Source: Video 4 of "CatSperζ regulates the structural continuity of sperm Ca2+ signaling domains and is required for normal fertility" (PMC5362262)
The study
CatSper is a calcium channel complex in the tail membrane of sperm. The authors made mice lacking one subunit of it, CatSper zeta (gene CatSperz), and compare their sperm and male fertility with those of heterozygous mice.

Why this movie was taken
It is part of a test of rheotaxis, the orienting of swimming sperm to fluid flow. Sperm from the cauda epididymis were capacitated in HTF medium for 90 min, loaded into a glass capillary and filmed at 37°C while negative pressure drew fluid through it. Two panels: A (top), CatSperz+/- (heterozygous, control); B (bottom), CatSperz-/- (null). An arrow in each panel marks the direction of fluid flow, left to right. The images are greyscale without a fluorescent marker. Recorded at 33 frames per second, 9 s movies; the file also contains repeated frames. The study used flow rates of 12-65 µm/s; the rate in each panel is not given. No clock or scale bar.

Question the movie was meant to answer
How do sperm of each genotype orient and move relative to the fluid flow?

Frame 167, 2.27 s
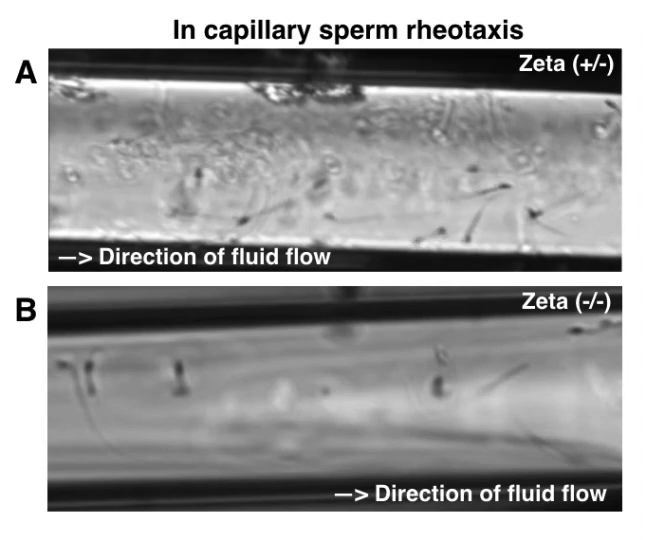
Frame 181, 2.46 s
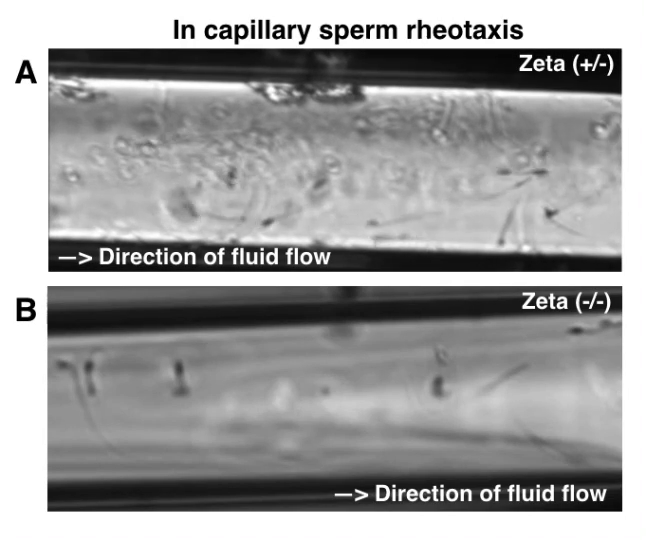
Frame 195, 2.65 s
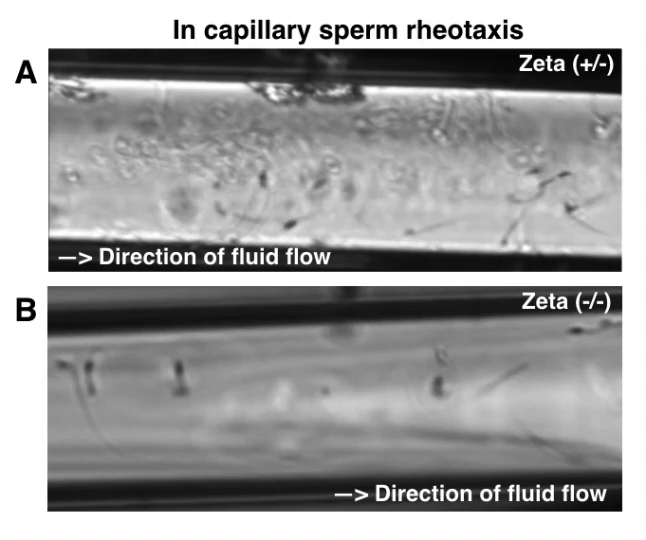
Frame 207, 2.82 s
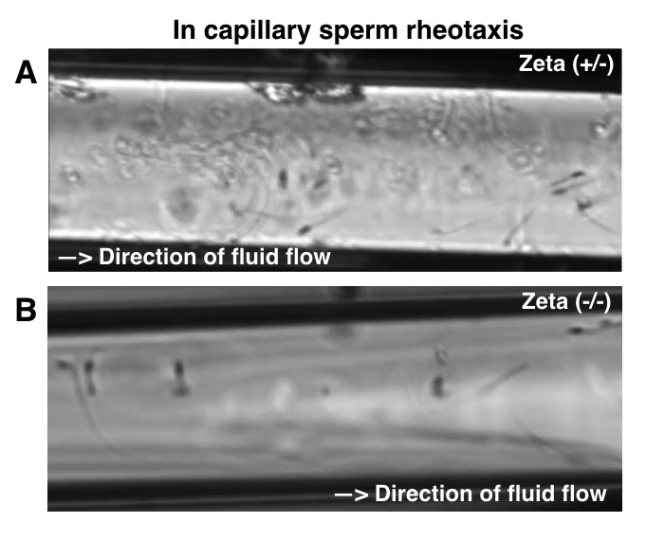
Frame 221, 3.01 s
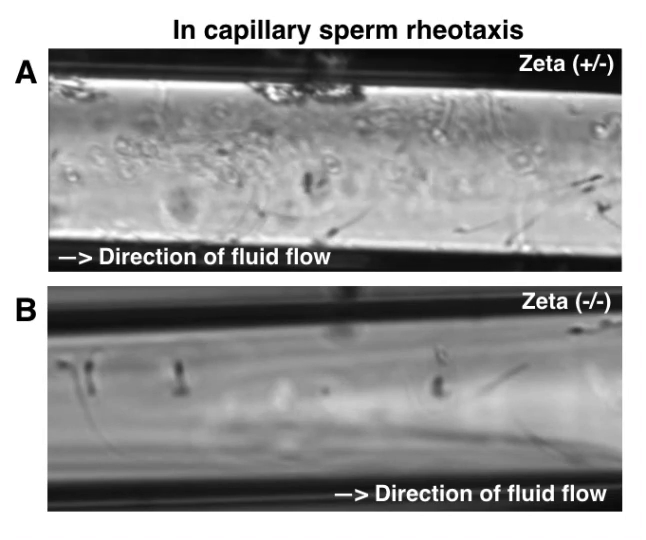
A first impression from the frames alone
A sperm head catches at the wall and the tail swings downstream, leaving the cell facing upstream after release. Seen: the cell drifts nearly across the flow with an almost constant slight lean. Its head then nearly stalls (about 2.5-3.1 s) next to a bright spot on the wall, the tail swings through tens of degrees, and the cell drifts off still facing upstream. No change of beat is visible, and an upstream-facing neighbour is swept back during the stall. Inference: brief head contact, perhaps with a wall irregularity, provides a pivot and near-wall shear provides the torque. Rheotactic orientation could then be acquired by intermittent catching without steering or steady swimming. The background does not mention head catching. On an epithelium, folds or transient binding could do the same.

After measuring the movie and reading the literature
Sperm head stalls briefly; its tail swings downstream
In one sperm, seen once, the head nearly stopped at the capillary wall just after a motile sperm passed over it, and its tail swung downstream several times faster than in any freely drifting stretch measured in that panel; what held the head and what turned the tail were not tested.

What cannot be settled comes first. This is one stall in one of about seven cell paths in the heterozygous panel. Whether the head was bound, whether immotile sperm held by the head turn the same way, and whether the tail was tangled with its neighbours cannot be tested here.

The event itself is real. A straight, apparently non-beating sperm drifts near the lower wall, lying almost across the flow; its tail angle falls only from 80° to 67° over 144 file frames. In frames 179-221 its head moves at 0.20 px/frame, against 1.6-1.7 earlier, while neighbours drift at 1.3-1.6. The tail swings at 0.60 deg/frame, or 0.52 if possible recoil in the first frames is left out; the earlier rate was 0.05-0.12 and the rate after release 0.15. Across 34 windows, the two stalled ones turn fastest; the free maximum is 0.20. Frames are distinct and the visible tail does not shorten.

Two details of the first account are wrong or incomplete. The head stopped 17-25 px upstream of the bright spot, which it later crossed without stopping. And the cell was disturbed: a motile sperm crossed its head around frames 155-165 and laid its tail over this tail; then the head lurched about 23 px, moved nearer the wall, and stalled at once. An upper neighbour lurched too. A second motile sperm touched the tail during the swing.

The likeliest cause is mechanical: a head held for a moment, with drag turning the free tail like a weathervane. One measurement goes against the simple form. In frames 221-229 the head was already moving at 1.3 px/frame, yet the turn was still 0.70 deg/frame and slowed only afterwards. The tail line also runs on towards the upper cells, so pulling by tangled tails is a serious rival.

The larger idea, that sperm acquire rheotactic orientation by intermittent catching, is not supported. No swimming cell did so; this one was swept out. Two other cells were oblique or upstream-facing without a stall, and the one null cell measured turned slowly while drifting free.

The paper reports counts of rheotactic sperm and a rolling-based torque model; catching was not found in the passages read or in Figure 6 and its supplement. Kantsler and colleagues already describe passive turning of surface-trapped sperm; only the transient stall in a non-swimming cell is left. The other two movies opened have no flow. The deciding test is immotile sperm at low density in smooth, anti-adhesive and textured capillaries.

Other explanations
1. Tangled distal tails, or tails of passing motile sperm, pull the tail round. About 25% as the main torque. For: the lurch is shared with an upper neighbour; signal along the extended tail axis continues towards the upper cells and overlap there cannot be separated; rotation persists in f221-229 when the head is moving. Against: the swing goes on before and after swimmer 2's contact (f189-199). As the trigger of the lurch and arrival at the wall, a passing swimmer is about 60% likely (timing only).

2. Stronger near-wall shear without a catch. About 7%. Against: rotation at the same height after release is 0.15 deg/frame, below the 0.28-0.41 expected from the angle change alone. For: wall distance fell as the stall began, and a null cell in panel B turned 50° to 41° over f337-397 while drifting, about 0.2 deg/frame.

3. Tilt out of the focal plane. About 3%: no shortening, though depth is unknown.

4. Catch on the bright wall irregularity. About 3%: 17-25 px away and crossed without a stop.

5. Active steering. About 2%: no beat resolved.

6. Repeated frames or flow stoppage: excluded for panel A by checks.

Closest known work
Nearest, opened: PMC4031982 (Kantsler 2014; keyword passages). Same: once a sperm is trapped at a surface, its tail samples faster flow than its head and the net torque turns the head against the flow. Different: its cells swim along the wall and the head is not stopped. What is left as new is only a single transient head stall with a fast tail swing in a non-swimming cell.

PMC4804285 (opened, keyword passages): passive torque on the conical, chiral flagellum of swimming human sperm; no head catching in the passages read.

PMC8387022 (opened, keyword passages): upstream turning rate proportional to shear times sin(angle) for bull sperm; no pinned cells in the passages read.

PMC6237856 (opened, keyword passages): stallion sperm in flow; nothing on head attachment in the passages read.

Not opened: PMC7536416 (sperm-oviduct binding, abstract only) and PMC6787227 (bacterial twitching in flow, abstract only), leads only. That a body held at one end turns downstream is established mechanics. The literature search covered open PubMed Central titles and abstracts only.

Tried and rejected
Repeated frames, flow stoppage, focal tilt and bright-spot catch rejected. Search for a second stall in panel A by kymograph: none; the same kymograph shows the known stall clearly. Window ranking of all tracked panel A cells. Test for a tangle along the extended tail axis: inconclusive, because neighbours overlap it. Test of whether rotation stops with release: partly failed, rotation stayed fast for about 8 frames. Only one panel B cell was measured. Automatic tail angles failed in places (cross cell f165-167 and after f265; cell n around f165-195; doublet at f233; upper2) and were not used; constrained re-tracking replaced them, and n before f161 only was used in a check. Other opened movies have no imposed flow.

